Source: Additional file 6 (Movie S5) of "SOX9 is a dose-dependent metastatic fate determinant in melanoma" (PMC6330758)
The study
The authors change the levels of the transcription factors SOX9 and SOX10 and of the scaffolding protein NEDD9 in human melanoma cell lines, and test growth, invasion, migration and lung colonisation in mice.

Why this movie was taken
It is one of five movies, one per treatment, of a wound-healing assay. A near-confluent layer of A375 cells (also called A375M in the paper) was scratched with a pipette tip to leave a cell-free gap about 1 mm wide. Here SOX10 is knocked down by shRNA and NEDD9 is overexpressed, both by lentivirus. Red is Lifeact-mCherry, which labels the actin cytoskeleton. Single panel, widefield microscope, one frame every 5 min for 450 min (7.5 h). No clock is printed. The scale bar has no printed length; the matching figure gives 50 µm.

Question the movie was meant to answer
What shapes do cells with this treatment take, and how do they move in relation to the gap over time?

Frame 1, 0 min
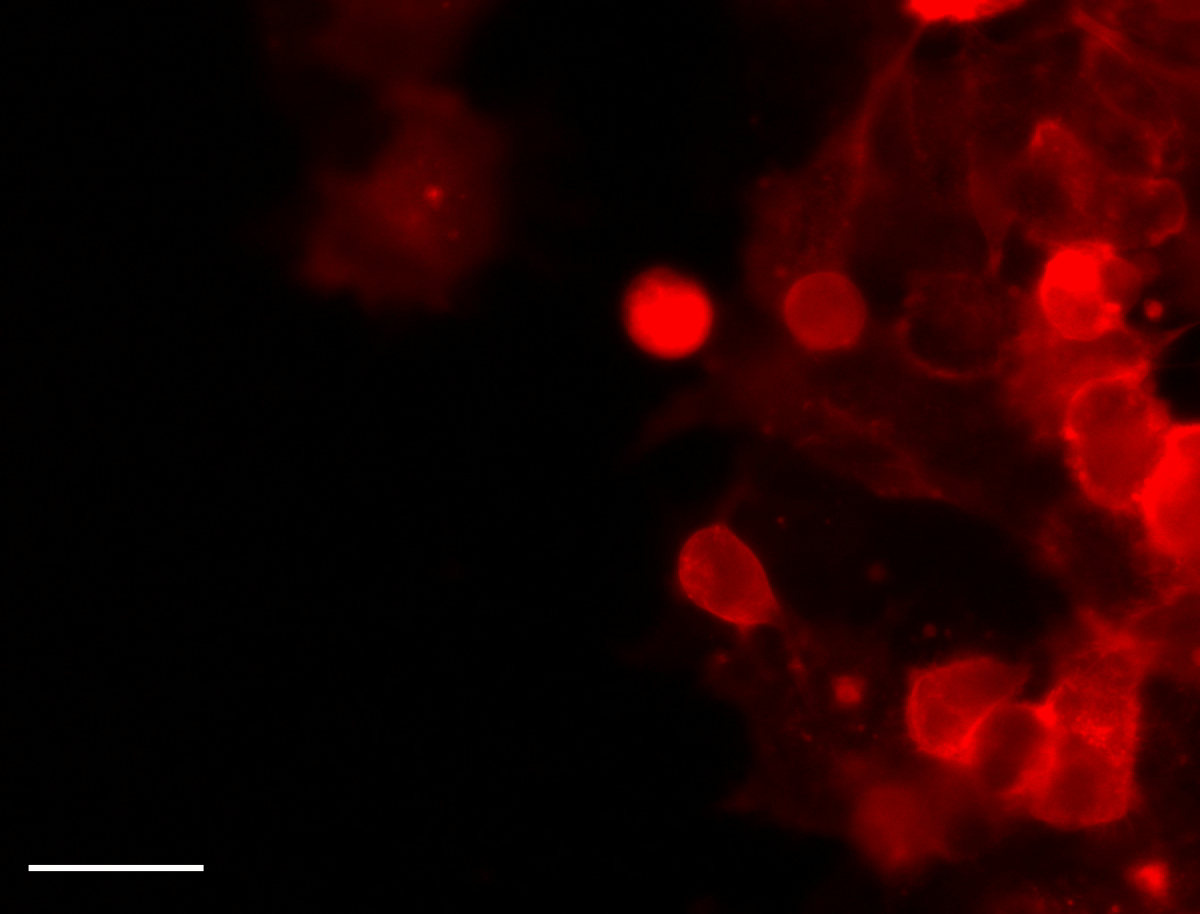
These A375 melanoma cells border a scratch, and the experiment asks whether extra NEDD9 changes how they move when SOX10 is low. SOX10 is a lineage transcription factor that sustains melanoma cells. NEDD9 is a scaffold at integrin adhesions, and in other melanoma work it joins DOCK3 to activate Rac, which drives actin-rich protrusions and elongated, mesenchymal movement. Rounded, amoeboid movement relies more on Rho-ROCK contraction of the cortex. Melanoma cells can switch between the two, so shape hints at which machinery dominates.

At the start, the population is mixed. Several cells are rounded, some with Lifeact concentrated in a cortical rim, while others lie thin and spread, with faint actin bundles and ragged edges facing the gap. Lifeact brightness varies widely, reflecting cell thickness and reporter expression as well as actin. The margin is loose: a very bright round cell and a tapered one sit at the front, and a dim, blurred cell or group lies out in the gap, perhaps left by the scratch.

Rounding could mean amoeboid behaviour, mitosis, or poor attachment after wounding or SOX10 loss. One frame cannot separate these, nor show direction; respreading, division or displacement would.

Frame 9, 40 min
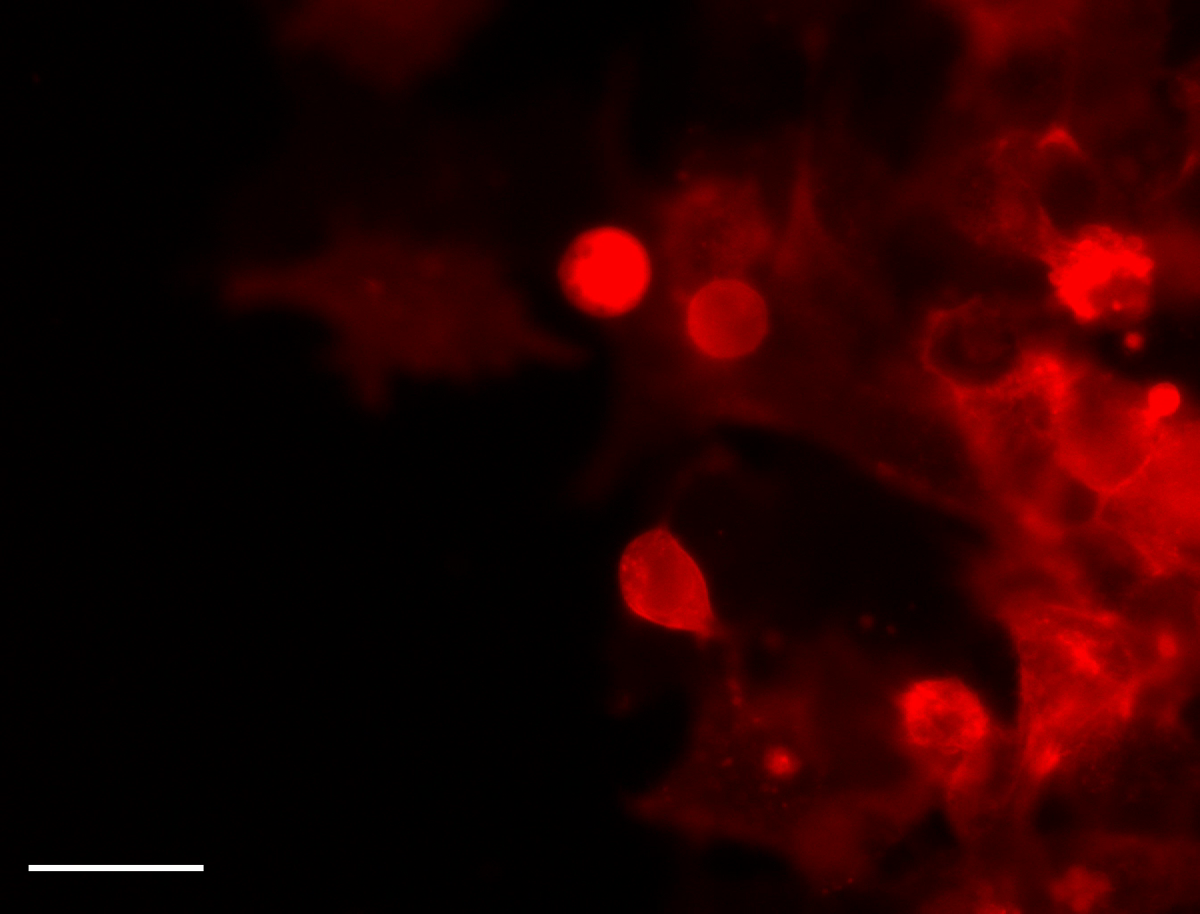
The population remodels its shape while its front rows begin to advance. In the group behind the margin, several cells that began round with a Lifeact-rich cortical rim have flattened into thin sheets with actin bundles, so part of the early rounding was reversible, probably contracted or freshly disturbed cells re-forming adhesions. The cell out in the gap has also changed, drawing out into an elongated body with pointed protrusions at both ends; it shifts mainly along the wound. A very thin flat cell with little Lifeact spreads between it and the margin from about 20 min, and a flat cell at the lower margin pushes a pointed extension into the gap. Such actin-driven protrusion fits Rac activity, though Rac is not measured here.

Other cells go the opposite way: one bright cell within the layer becomes lobed and blebbed, through either cortical contractility or early death. The two round cells near the front and the tapered one keep their shapes, with no division, yet travel about 15-25 µm gapward. Specks on the bare substrate and the blebbed cell hardly move, so the margin itself is advancing; round cells and debris are probably carried on the spreading cells beneath them.

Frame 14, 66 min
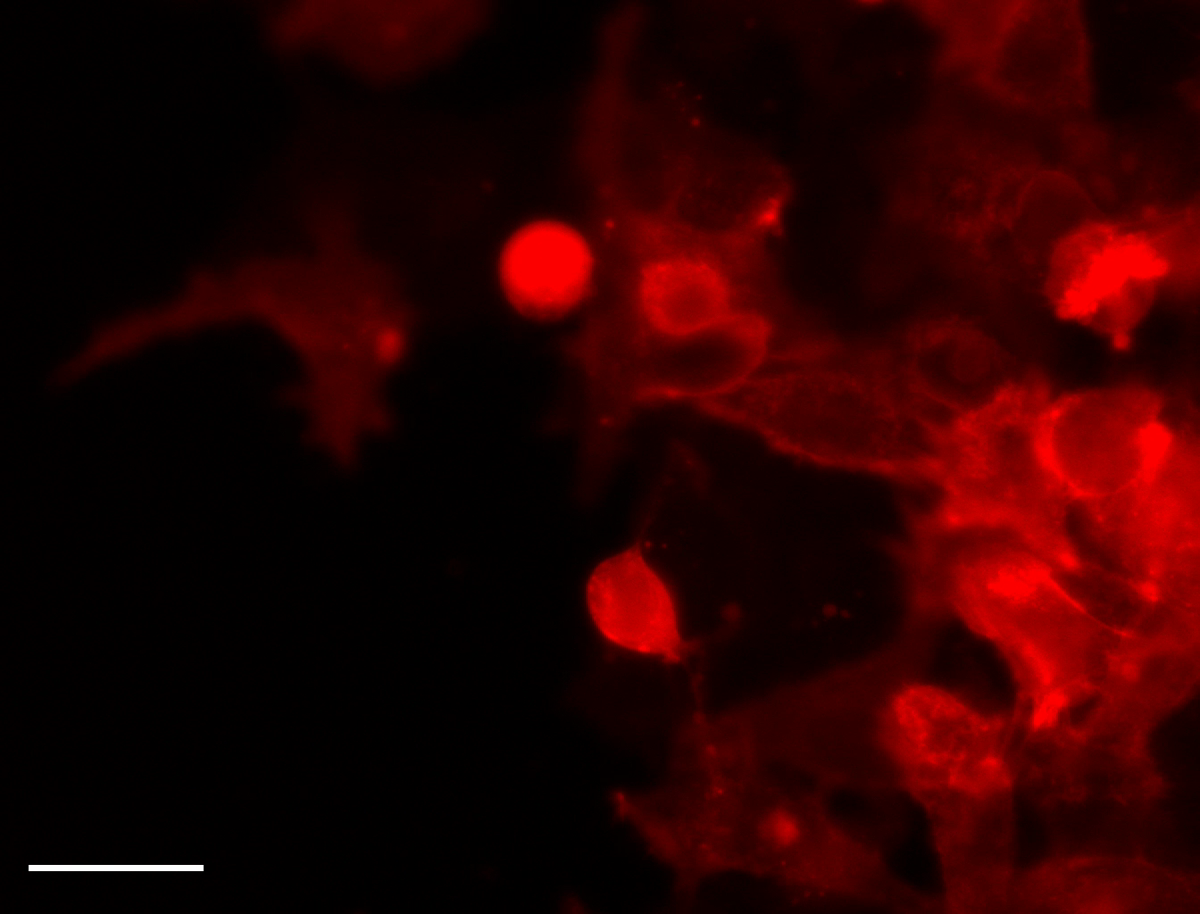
The elongated cell out in the gap takes a polarised step. Its front thins into a long process deeper into the cell-free area, its tip advancing about 45 µm while the centre of the cell moves about 30 µm; specks on the bare substrate stay still, so this is real travel. The opposite tail holds until about 56 min, then pulls in within five minutes, leaving a Lifeact-rich knot. Extension followed by abrupt rear release fits mesenchymal migration: actin polymerisation drives the front, then rear adhesions probably yield to myosin tension. Unlike its earlier shift along the wound, this movement runs into the gap.

At the margin, flat cells retract some edges, leaving a Lifeact-rich corner on one and narrowing another, so protrusion and contraction coexist. The dimmer round cell changes from a smooth ball to a ragged ring, possibly beginning to spread, though a refocus near 51 min sharpens actin detail. The bright round cell stays spherical but moves some 20 µm gapward over the faint flat cell beneath it, more likely as a passenger than by its own crawling; the tapered cell moves about half as far. The blebbed cell remains irregular, its fate unresolved.

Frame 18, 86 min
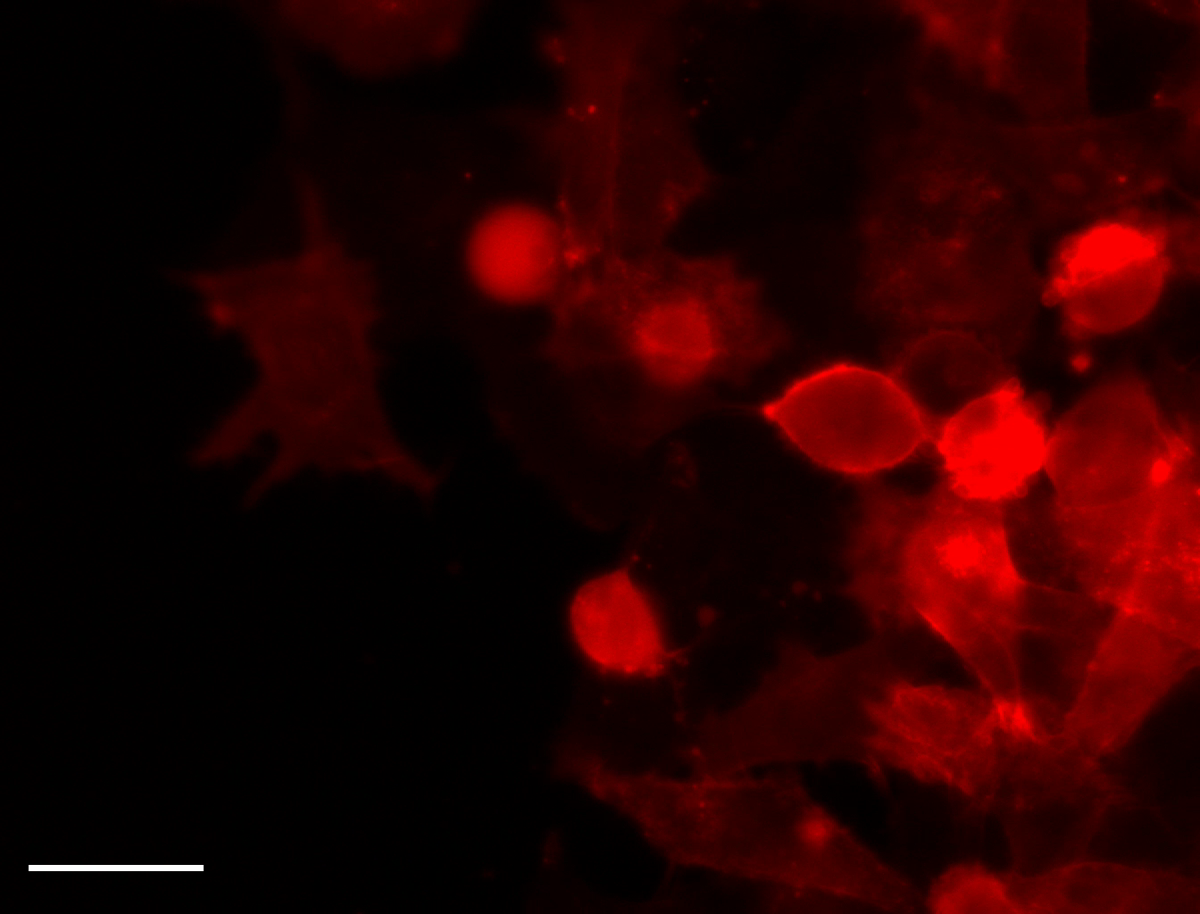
Contraction now outweighs protrusion. Between 71 and 76 min, a thin cell stretched along the gap edge lets go of its long margins and snaps into a compact body with a Lifeact-rich rim, then settles into a lens held at two pointed ends. Its neighbour gathers up over the same period, becoming a bright, knobbly ball by 81-86 min. Adhesion loss under cortical actomyosin tension probably drives both; release of a shared pull could explain the near-synchrony. Early mitotic rounding remains possible, but no division follows yet.

The cell in the gap also withdraws its long process, mostly between 71 and 81 min, leaving a Lifeact-rich knot and a compact body with several short points. Its tip gives back nearly 40 µm, but its body keeps the ground it gained, so the earlier step was a real displacement even though the leading process failed. It stays mesenchymal in shape, but without lasting polarity.

The previously blebbed cell rounds up beside a small detached fragment, keeping death or blebbing possible.

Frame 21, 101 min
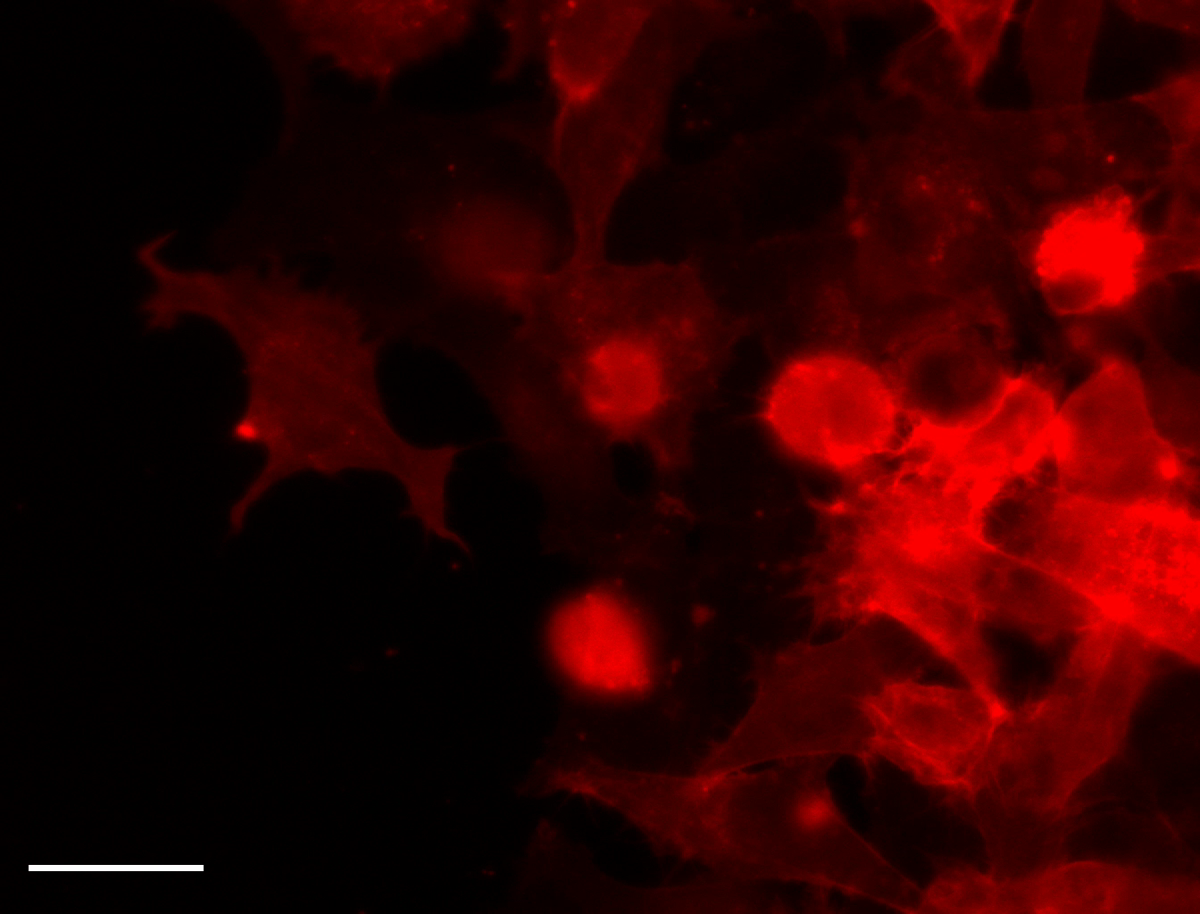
The two cells that contracted together now diverge, so their rounding need not have had one cause. The lens-shaped cell loses its inner anchor by 91 min and becomes nearly spherical, keeping a Lifeact-rich rim and a short outer tether until 96 min. This fits mitotic rounding or continued cortical contraction with adhesion loss; no division is visible. Its knobbly neighbour becomes angular by 96 min, then spreads into a lace of actin-rich processes by 101 min. That recovery argues against early mitosis or death there, and shows how quickly amoeboid-like rounding can reverse, probably through new adhesions and Rac- or Cdc42-driven actin assembly. A lower focal plane at 101 min exaggerates the filament detail.

The gap cell trims its processes to a few curved arms. One forks toward the cell-free area while another withdraws to a Lifeact-rich knot, yet the body barely moves: protrusion still without translocation.

The round cell at the front dims from 91 min, before the refocus, suggesting lift-off or leakage.

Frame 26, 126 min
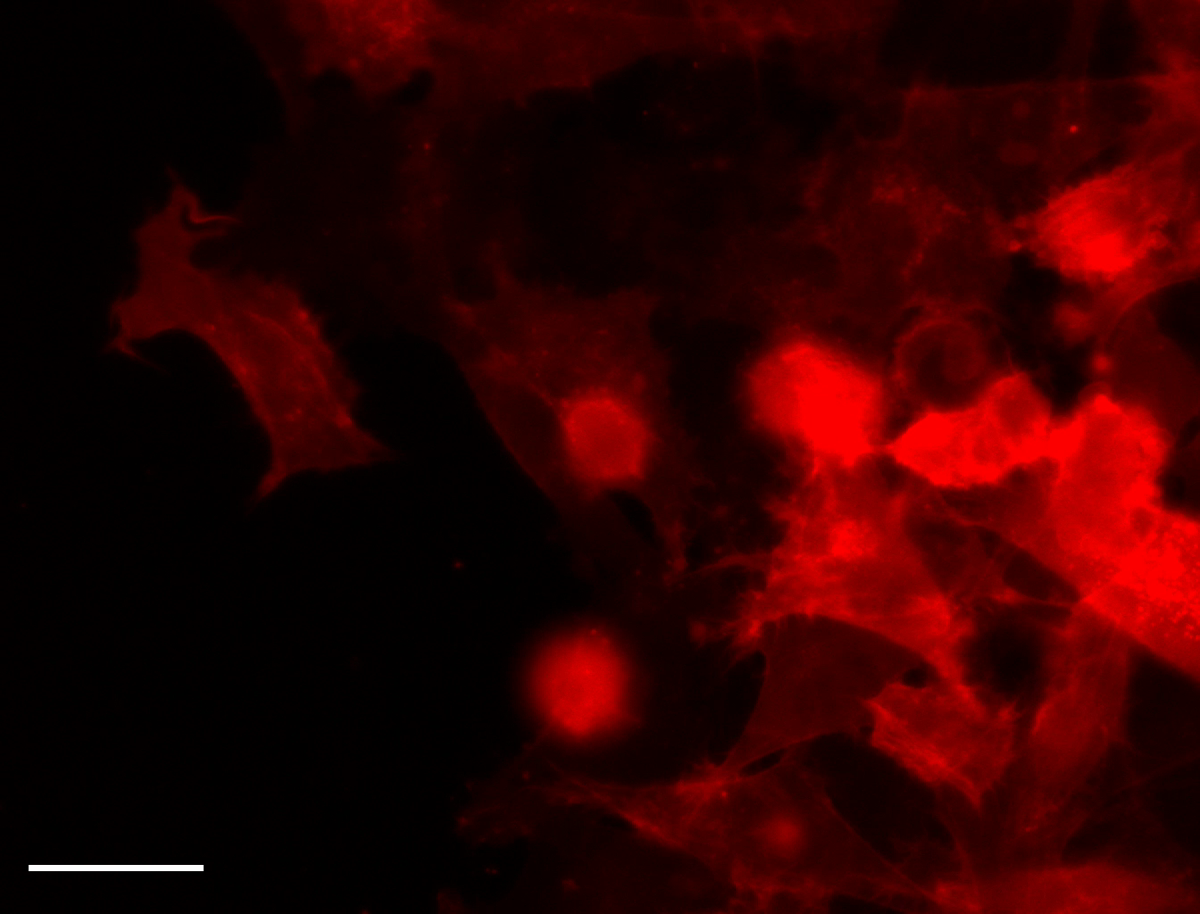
Cells are now letting go at one end and re-forming adhesions at others. The cell in the gap translocates modestly: its trailing arms withdraw, the last mostly between 116 and 121 min into a Lifeact-rich knot, while its front broadens into a forked, spread edge. The rear gains far more ground than the front, so rear contraction probably moves the body more than new protrusion does.

The two bright cells at the front part ways. The round one, already dimming, fades to a faint blur and is lost by about 121 min, which fits slow lift-off or leakage. The tapered one loses its point and becomes a near-perfect sphere by 116 min, probably as its last attachment yields.

Along the margin, an elongated cell's tail thins to a thread at 111 min and is gone by 116, recoiling to a knot. The flat cell it touched slides the opposite way, carrying the rounded body on it, through released tension or active crawling.

Deeper in, the blebbed cell flares blebs around 116 min, then spreads with parallel actin bundles by 126, weakening my death reading. The spherical cell turns lobed at 126 min, undivided: respreading, contraction or early division. The lace I credited to one recovering cell now resolves into two, a compact body pulling away and a flat sheet, so that respreading is less certain.

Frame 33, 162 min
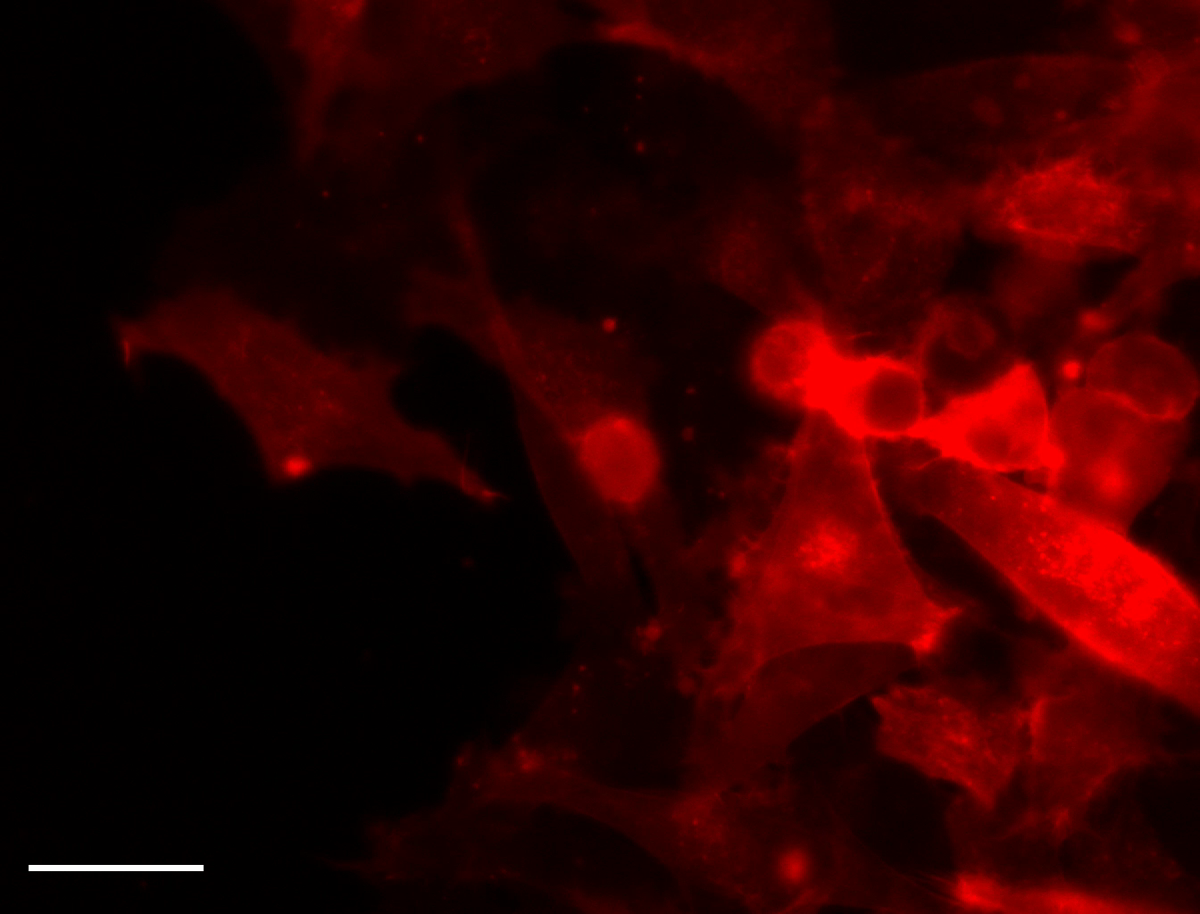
The cells keep reversing polarity, so movement stays active without becoming directed. The cell in the gap folds its forked front: one arm collapses into a Lifeact-rich knot at 137-142 min. Its opposite corner meanwhile extends about 35 µm back toward the layer. A third, lower point probes until 157 min, then is drawn in by 162. Rac-driven protrusion probably competes here among several fronts, with contraction removing the losers. Along the lower margin, a thin flat cell reaches perhaps 25 µm into the gap.

The remaining sphere at the front, the cell that was tapered until about 100 min, vanishes between 137 and 142 min without leaving fragments. It rounded fully, stayed intact and then went in one interval, so detachment fits best, unlike the slow fade of the other round cell.

Deeper in, the lobed cell forms two large rounded lobes around a Lifeact-rich middle. They persist for over 20 minutes with no narrow furrow, favouring large contraction-driven blebs that rebuilt their cortex, though division is not excluded. Its neighbour loses its pointed contact, rounds up with blebs by 142 min, then respreads into a triangle. The flat cell below trades ragged processes for smooth, concave edges, suggesting tension between firm adhesions.

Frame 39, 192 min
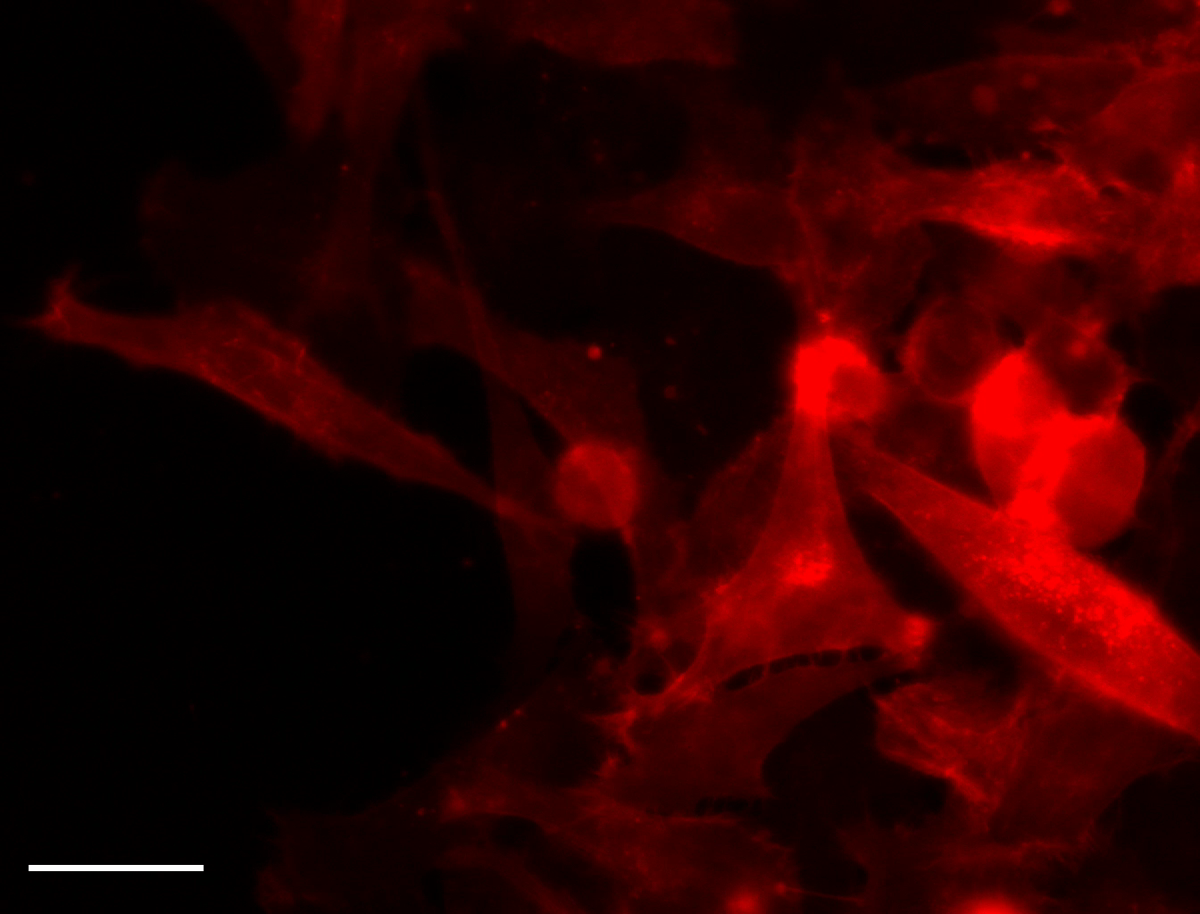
The cell in the gap turns its competing fronts into one long axis. Its third corner and Lifeact-rich knot are absorbed by about 172 min. The outer tip reaches roughly 20 µm farther into the gap, mostly in the first five minutes, while the inner tip lengthens later to overlap the flat cell at the margin. The resulting spindle grows from about 115 to 160 µm, a clearly mesenchymal shape, but two anchored ends pulling in opposite directions probably limit net travel. A thin sheet along the lower margin also spreads perhaps 20-25 µm gapward.

Deeper in, the lobed cell draws in one lobe by 172-177 min and becomes a compact ball, then bulges again. That supports large reversible blebs over division. Its triangular neighbour loses contact and rounds, beside a sphere that brightens and shares a Lifeact-rich border with it: either another cell rounding or a giant bleb.

By 187-192 min two flat cells below separate, leaving thin strands across the new opening, which suggests tension pulling on their remaining contacts.

